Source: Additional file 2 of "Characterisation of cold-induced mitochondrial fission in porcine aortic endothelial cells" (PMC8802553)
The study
The authors keep cultured porcine aortic endothelial cells at low temperatures relevant to organ preservation, then return them to 37 °C, and examine mitochondrial shape, the proteins that control it, and cell energy content.

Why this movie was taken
It follows living cells during the rewarming phase. The cells had been kept for 48 h at 4 °C in a modified Krebs-Henseleit buffer with glucose and deferoxamine (an iron chelator added to prevent iron-dependent cold injury), and were then slowly rewarmed to 37 °C on the microscope. Mitochondria are stained with MitoTracker Red, shown in greyscale (brighter means more dye signal). Single panel, fluorescence microscopy. There are 18 images, 5 min apart, with light exposure kept low to limit phototoxicity. The printed clock runs from 00:00 h to 01:25 h. No scale bar is visible in the first and last frames.

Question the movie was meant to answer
What, if anything, happens to the shape, length and distribution of the mitochondria while cold-stored cells are rewarmed, and when?

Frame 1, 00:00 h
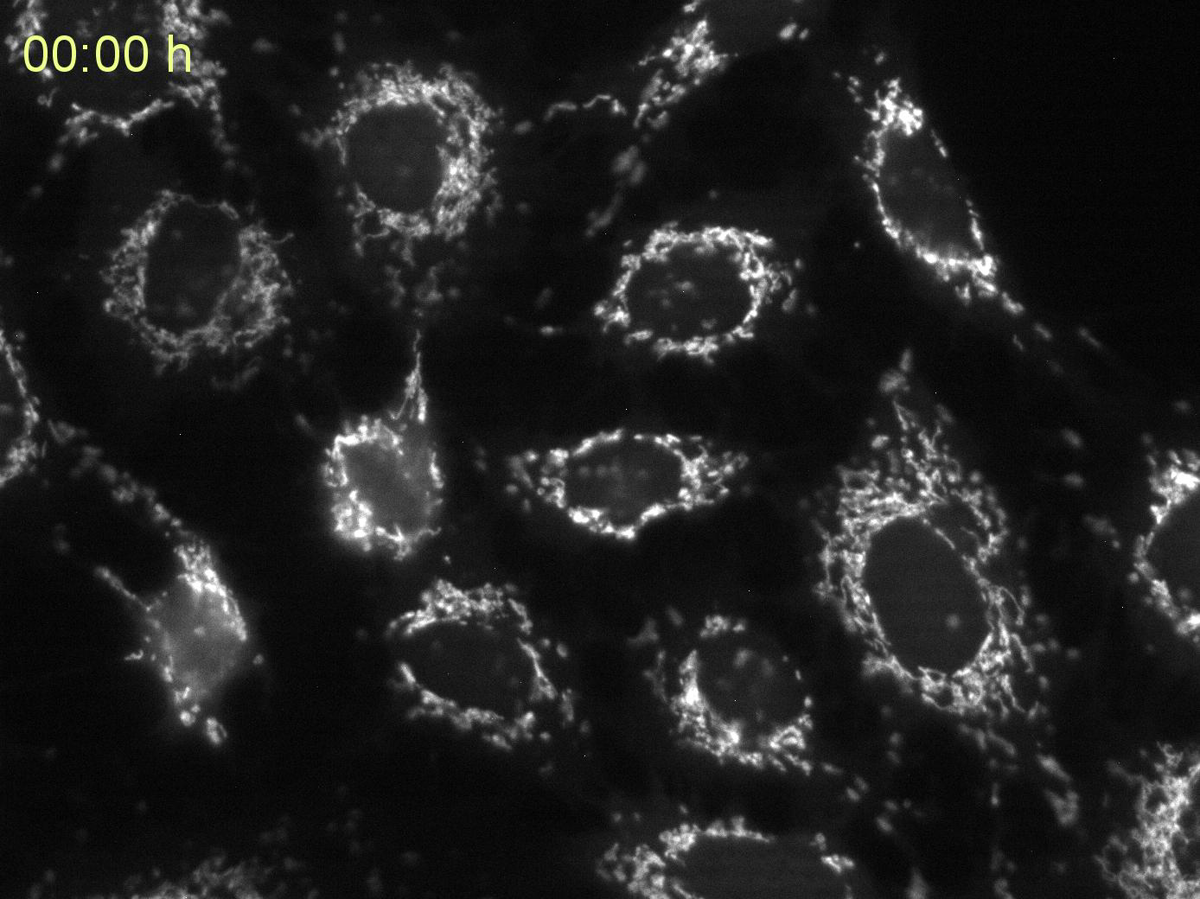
These porcine aortic endothelial cells have come through 48 h at 4 °C with mitochondria that still hold MitoTracker, a dye whose loading generally depends on membrane potential, so the inner membrane was probably still polarised when they were stained. In warm endothelium, mitochondria form tubules that constantly divide (Drp1, recruited by receptors such as Fis1 and Mff) and rejoin (mitofusins outside, OPA1 inside), while motors spread them along microtubules. Cold slows these GTPases and the ATP supply, and in many cells depolymerises microtubules. Deferoxamine should hold back iron-driven injury, so rewarming can test whether the network rebuilds, fragments or redistributes once enzymes and motors regain speed.

At the start, most cells keep their mitochondria crowded around the dark nucleus, with only scattered short pieces in the thin periphery. Shape varies between neighbours: some cells retain fine, winding threads, while others carry mostly short rods and beads, so the population starts partly fragmented rather than uniformly so. Two compact cells have a diffuse haze over the cell body, which could mean dye leaking from depolarised mitochondria, or simply a thicker, rounded cell adding out-of-focus light. One of them still extends thread-like mitochondria into a narrow process. A single frame cannot show whether cold shortened them, or whether they are moving.

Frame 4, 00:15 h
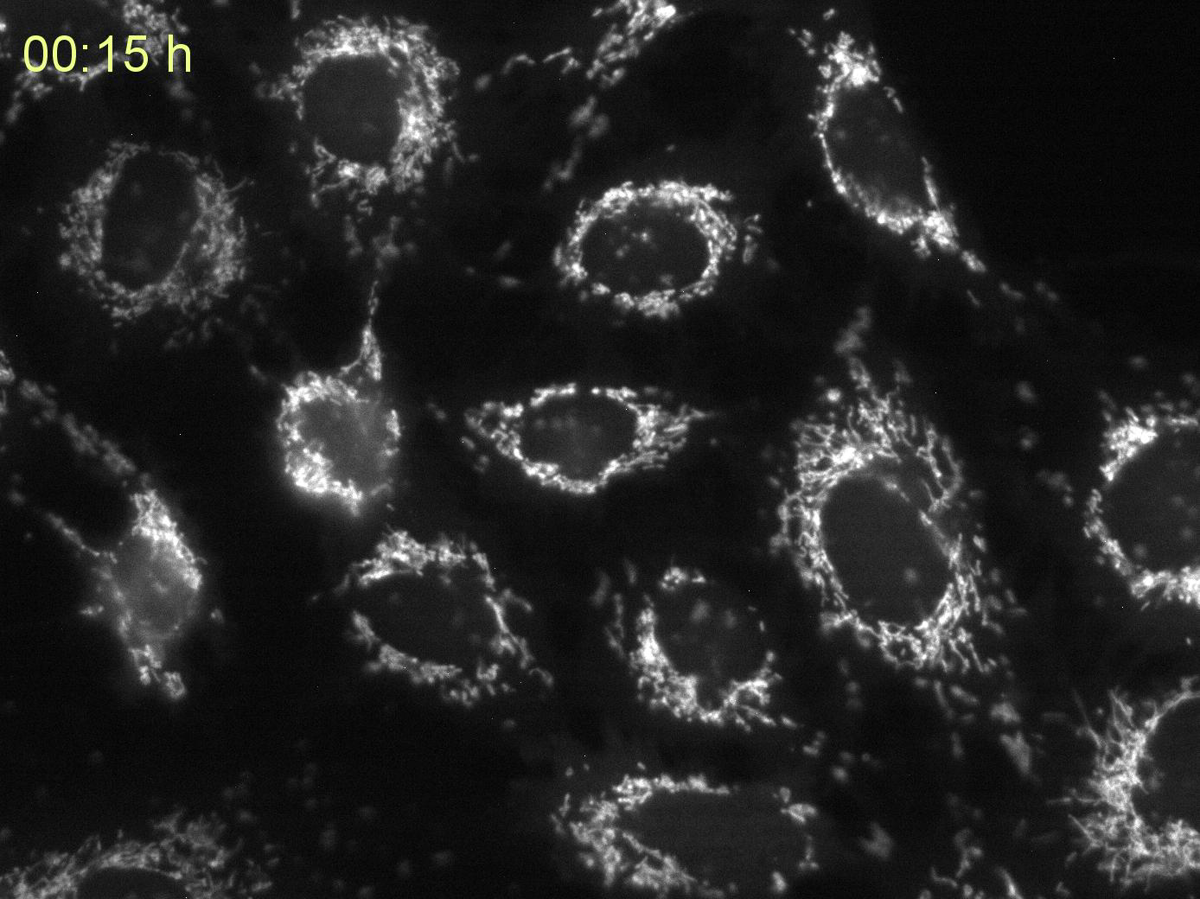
One endothelial cell begins to line up its mitochondria before any general change in length, probably because the tracks and motors that position them are recovering as the cells warm. In the cell at the lower edge, beside the large one with the oval nucleus, curled and looping threads at 5 min straighten by 10 to 15 min into spokes pointing away from the nucleus. Regrowing microtubules, with kinesin and dynein pulling again, would explain this, though tubulin is not labelled and part of this cell lies outside the field.

The other cells change much less. The large oval-nucleus cell already has some rods pointing outward on its lower flank at 5 min and gains little radial order by 15 min, and the spindle-shaped cell shows at most a hint of alignment at its tapering end. So recovery does not start everywhere at once.

Most mitochondria still crowd the nucleus, and I see no general fragmentation or loss of dye. Apparent length is unreliable where focus drifts. Both compact cells keep their haze almost unchanged relative to their mitochondria, so thickness and partial depolarisation both remain possible.

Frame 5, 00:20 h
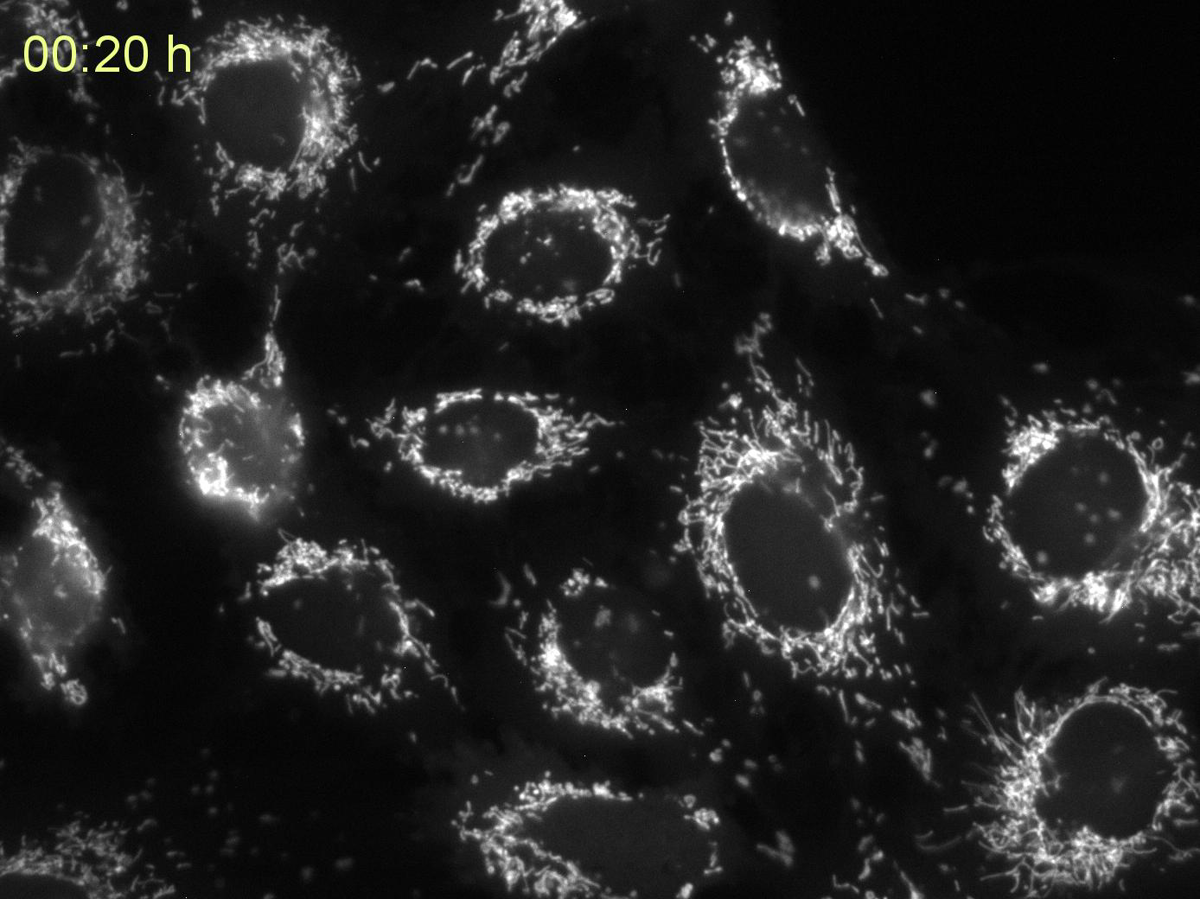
The endothelial cells keep the layout they had 5 min ago, with most mitochondria around the nucleus and no wave of fragmentation or spreading. All the cells shift together, so this is field drift, not migration. Focus is also sharper, so crisper outlines cannot be read as elongation.

The sharper view does clarify shape: many blurred spots in the thin periphery resolve into separate short rods, so some of the earlier "beads" were probably defocused rods rather than swollen mitochondria. The cell with the radial fringe carries long, thin threads fanning outward, while several neighbours keep short, crowded pieces. Its radial order persists, and the spindle-shaped cell now joins it: rods at one tapering end lie side by side, pointing away from the nucleus. That fits mitochondria held along recovering microtubules, although sharper focus makes the alignment easier to see. Cells probably differ in how much network survived the cold or has recovered.

In the round compact cell, mitochondria stand out more distinctly over the hazy body, favouring thickness over wholesale dye release, though partial depolarisation remains possible.

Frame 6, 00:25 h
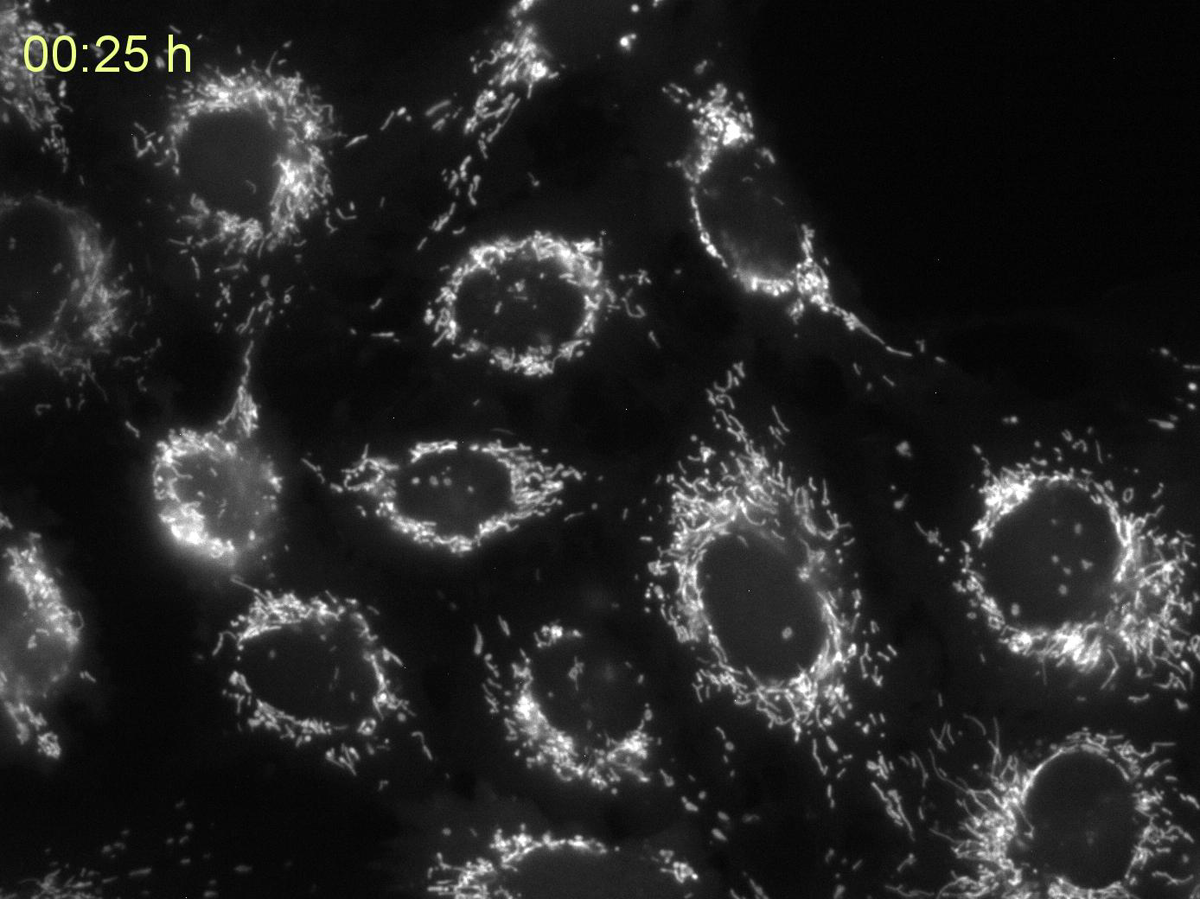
Individual mitochondria are now being extended outward, probably pulled along microtubules by kinesin as the cells warm, while the perinuclear mass stays put. After allowing for the continuing field drift, the spindle-shaped cell replaces loose short pieces at one tip with a thin thread reaching outward. The cell just below the round compact one straightens a curved mitochondrion into a rod pointing away from its nucleus. In the cell bordering the empty area, a fine string of mitochondria now occupies more of its thin process. Here some pieces may simply have come into focus.

These changes could combine transport, stretching and end-to-end fusion; images 5 min apart do not show a joining event. The small mitochondria over the spindle cell's nucleus keep nearly the same arrangement, so movement is selective rather than a general flow. Short rods remain common and there is still no wave of fragmentation. The round cell's haze persists, leaving its polarisation unresolved.

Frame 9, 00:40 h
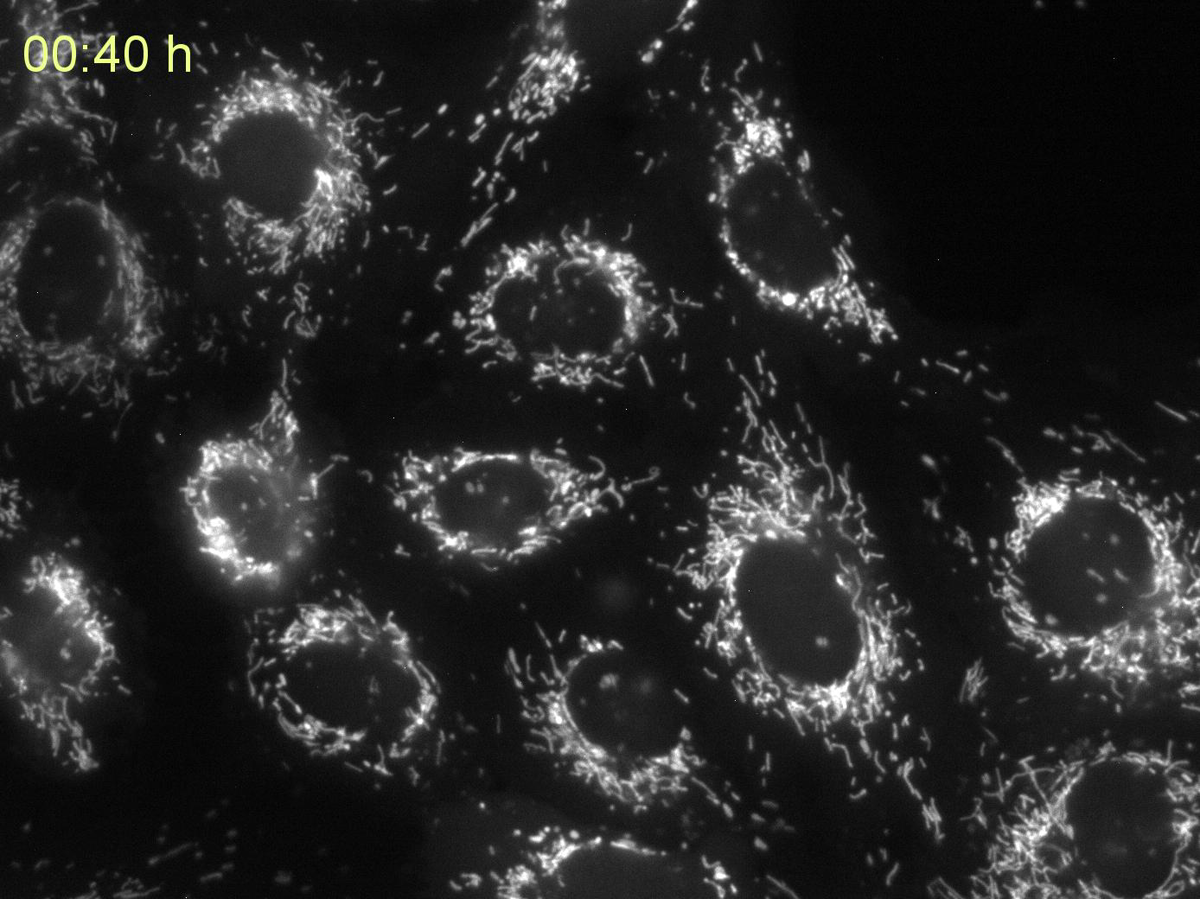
The endothelial cells are loosening their perinuclear mitochondrial rings and sending more mitochondria outward, probably as rewarmed motors regain ATP and tracks. The large oval-nucleus cell shows it best: the short, tangled cluster above its nucleus has become a fan of straighter, separate rods, some longer, reaching into the cytoplasm. The neighbouring round-nucleus cell has a looser ring with rods projecting from it. Focus dipped at 30 min, but at 40 min it is about as sharp as at 25 min, so the new layout is more than refocusing.

Traffic runs both ways. The spindle cell lost the thread at one tip while a thin, curved one emerged at the other. In the cell bordering the empty area, the string I described at 25 min has gone, leaving a compact cluster, so that extension was not lasting; dynein-driven return or retraction of the process could explain it.

Rods and threads coexist, without general fragmentation. Transport is better supported than fusion, since no joining is resolved. The round compact cell remains hazy.

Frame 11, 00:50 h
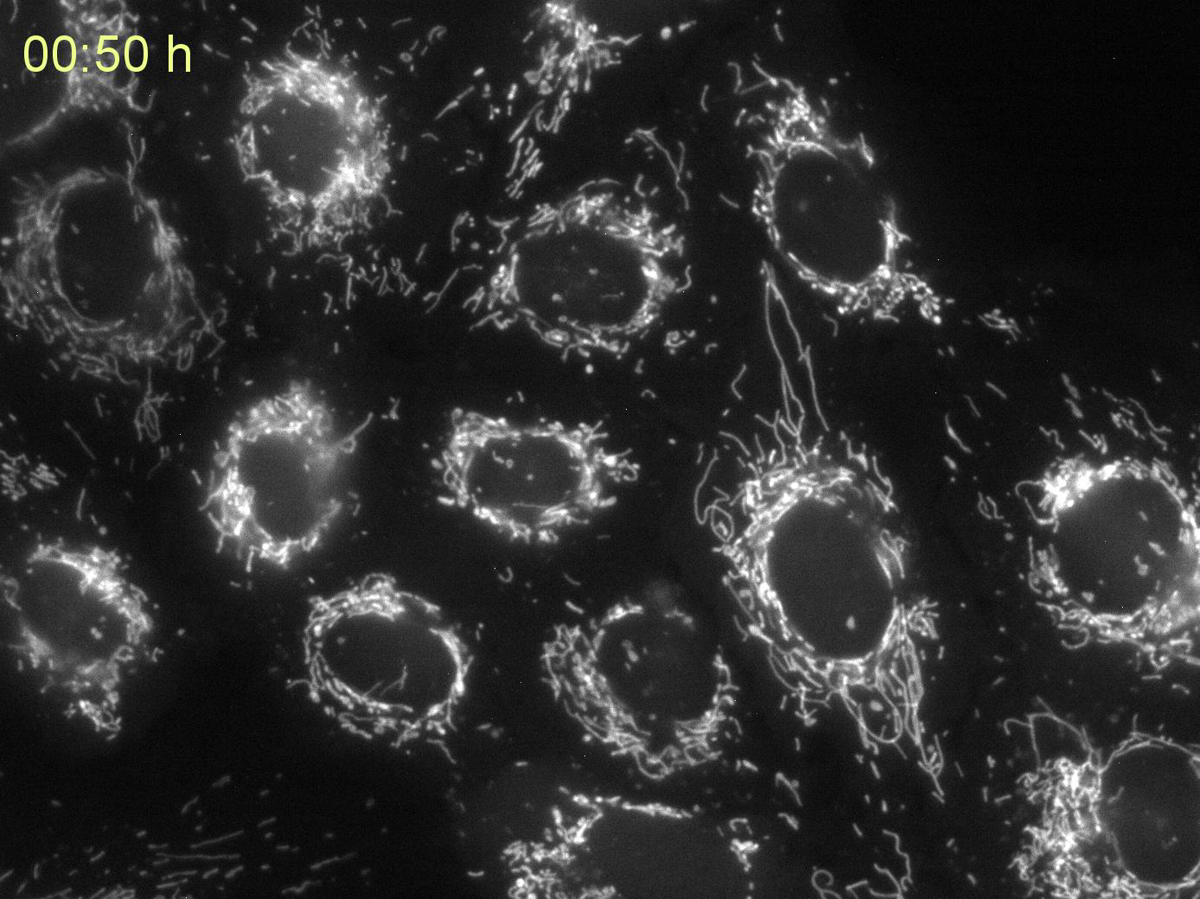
The endothelial cells have begun building longer mitochondria, probably because fusion by mitofusins and OPA1 now outpaces Drp1 fission as the cells warm. In the large oval-nucleus cell, the upper process held separate rods at 40 min; a few long threads appear there by 45 min, and by 50 min they run almost its full length. Its lower end now carries long, looping threads too. In the cell below the round compact one, short rods give way to longer threads curving around the nucleus. Those rods were already resolved, so focus alone cannot explain this. My 40 min preference for transport over fusion needs revising, although stretching or close end-to-end alignment could contribute.

Elongation is uneven: many peripheral pieces remain short. The spindle cell instead draws mitochondria back from its tapering tip into a compact ring, and the round compact cell loses its upward plume, consistent with inward transport or process retraction.

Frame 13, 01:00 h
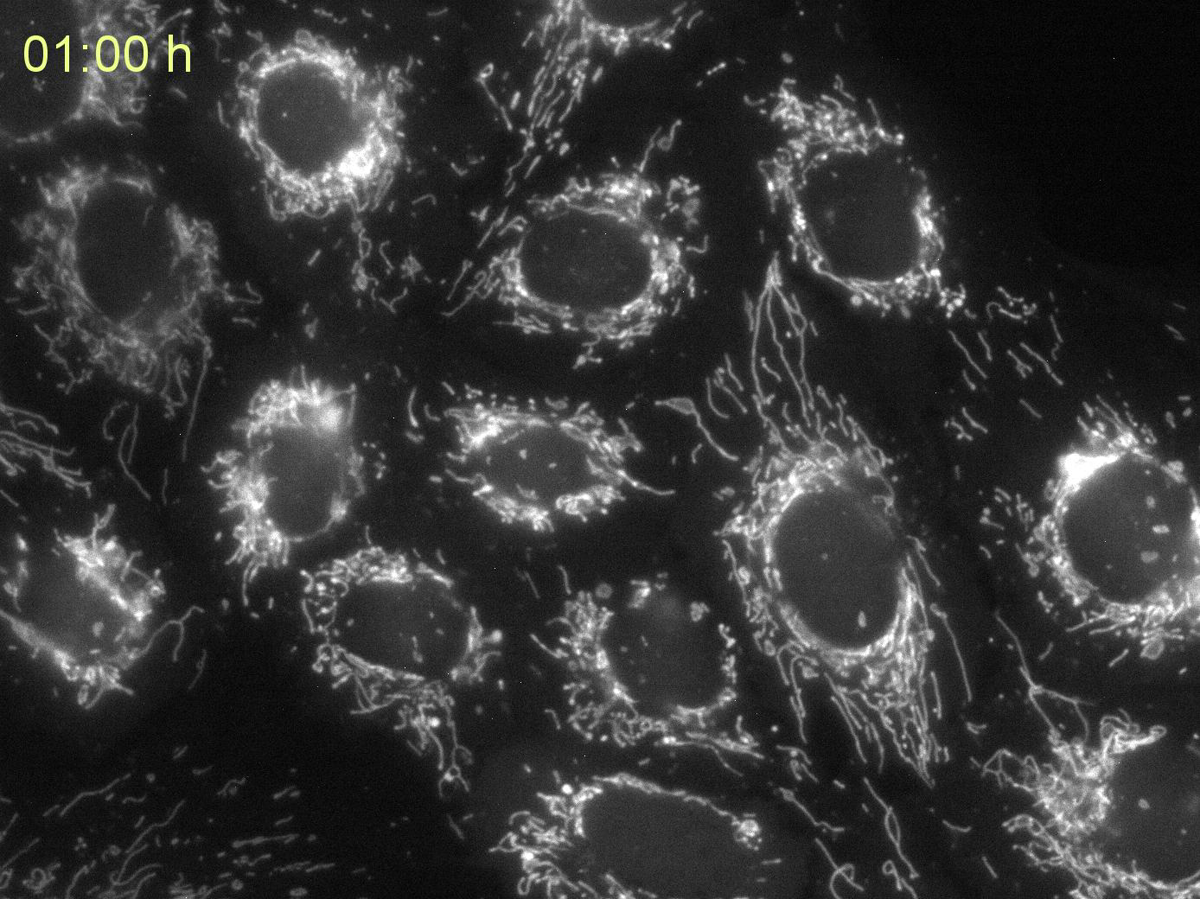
Elongation is now spreading from a few cells to many, and the endothelial cells are carrying the longer mitochondria into their periphery, so fusion and outward transport probably act together. In the thin cytoplasm at the left edge, short pieces at 50 min give way to long, parallel threads by 55 min that persist at 60 min. The large oval-nucleus cell turns its lower loops into straighter strands and widens its upper fan. The cell below the round compact one opens its tight ring: two thin threads leave it at 55 min, then a looping, apparently branched plume by 60 min, though crossing threads can mimic branches. The spindle cell again sends a thread into its tip, so the earlier withdrawal was temporary. Its lower neighbour loses the thread it extended at 55 min and keeps short, curly pieces, so remodelling remains uneven.

At the same time, diffuse dye rises over the nuclei and cytoplasm of most cells, from about 17% to 26% of mitochondrial brightness over the large nucleus since 40 min. Some MitoTracker may be leaving the mitochondria through partial depolarisation, warming or light exposure, or cell thickness may be changing; the tubules stay well stained. The round compact cell goes the other way: its nucleus has cleared and its haze is now concentrated at one corner.

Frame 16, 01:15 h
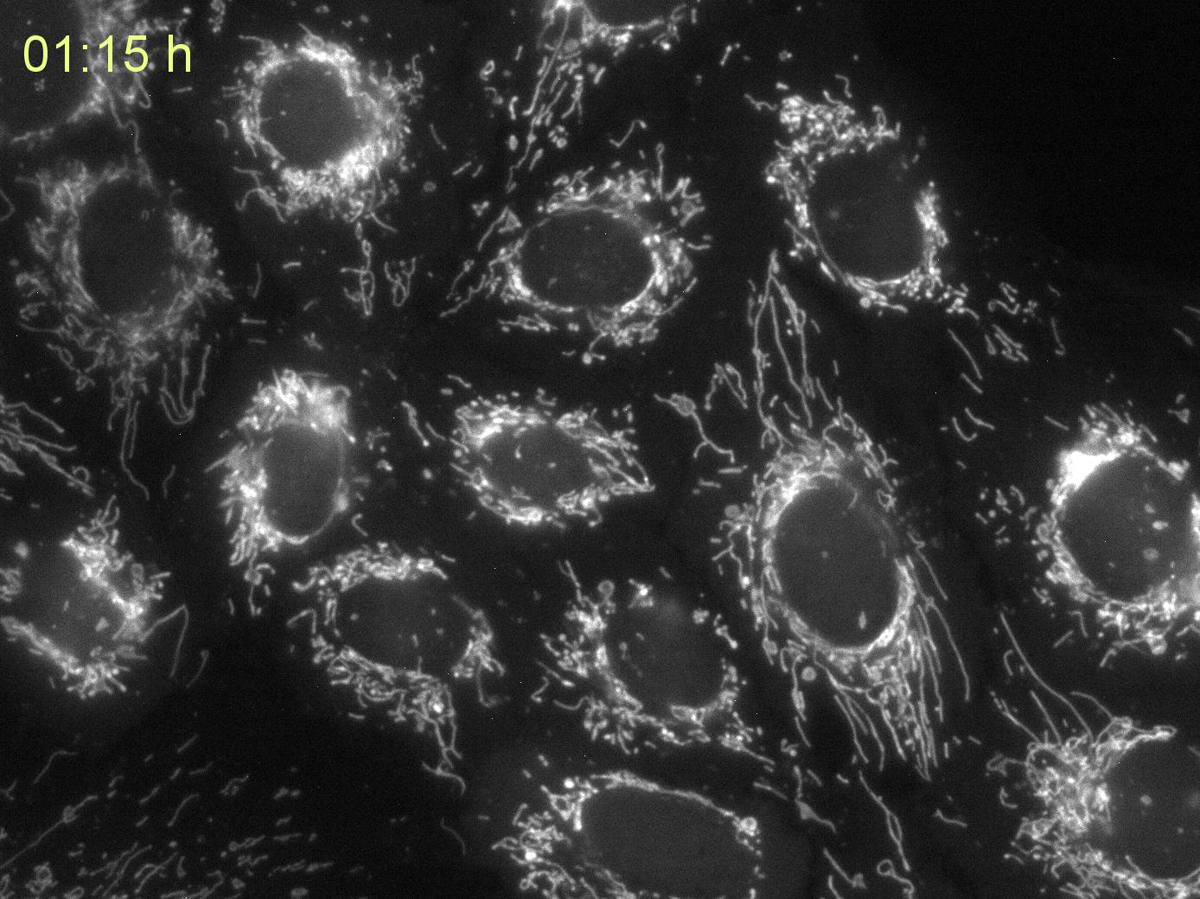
The endothelial cells now remodel their elongated mitochondria rather than simply lengthening them further, as expected when fusion, fission and transport all run at once. Below the pale-ringed cell at upper left, long hairpin threads trail from the perinuclear mass by 70 min and persist. In the cell beside it, loose peripheral pieces give way to branched, then closed, loops by 75 min, suggesting fusion or self-contact, though overlap can look the same.

The spindle cell's single tip thread hooks sideways at 65 min and shortens by 70; by 75 min several threads converge there, probably sharing a microtubule bundle. In the cell below the round compact one, the apparently branched plume becomes separate, roughly parallel strands, so crossing probably explains much of that branching.

Elongation is not universal: the cell at the top edge keeps a few long parallel threads, but more of its mitochondria are now short rods, beside a small cluster of rounded forms that has been there since 60 min; local fission or curling could explain this. The large oval-nucleus cell keeps its long threads. Diffuse dye stays raised but no longer climbs. The two-process compact cell is hazy again, while the round one stays clear over its nucleus with a bright corner.

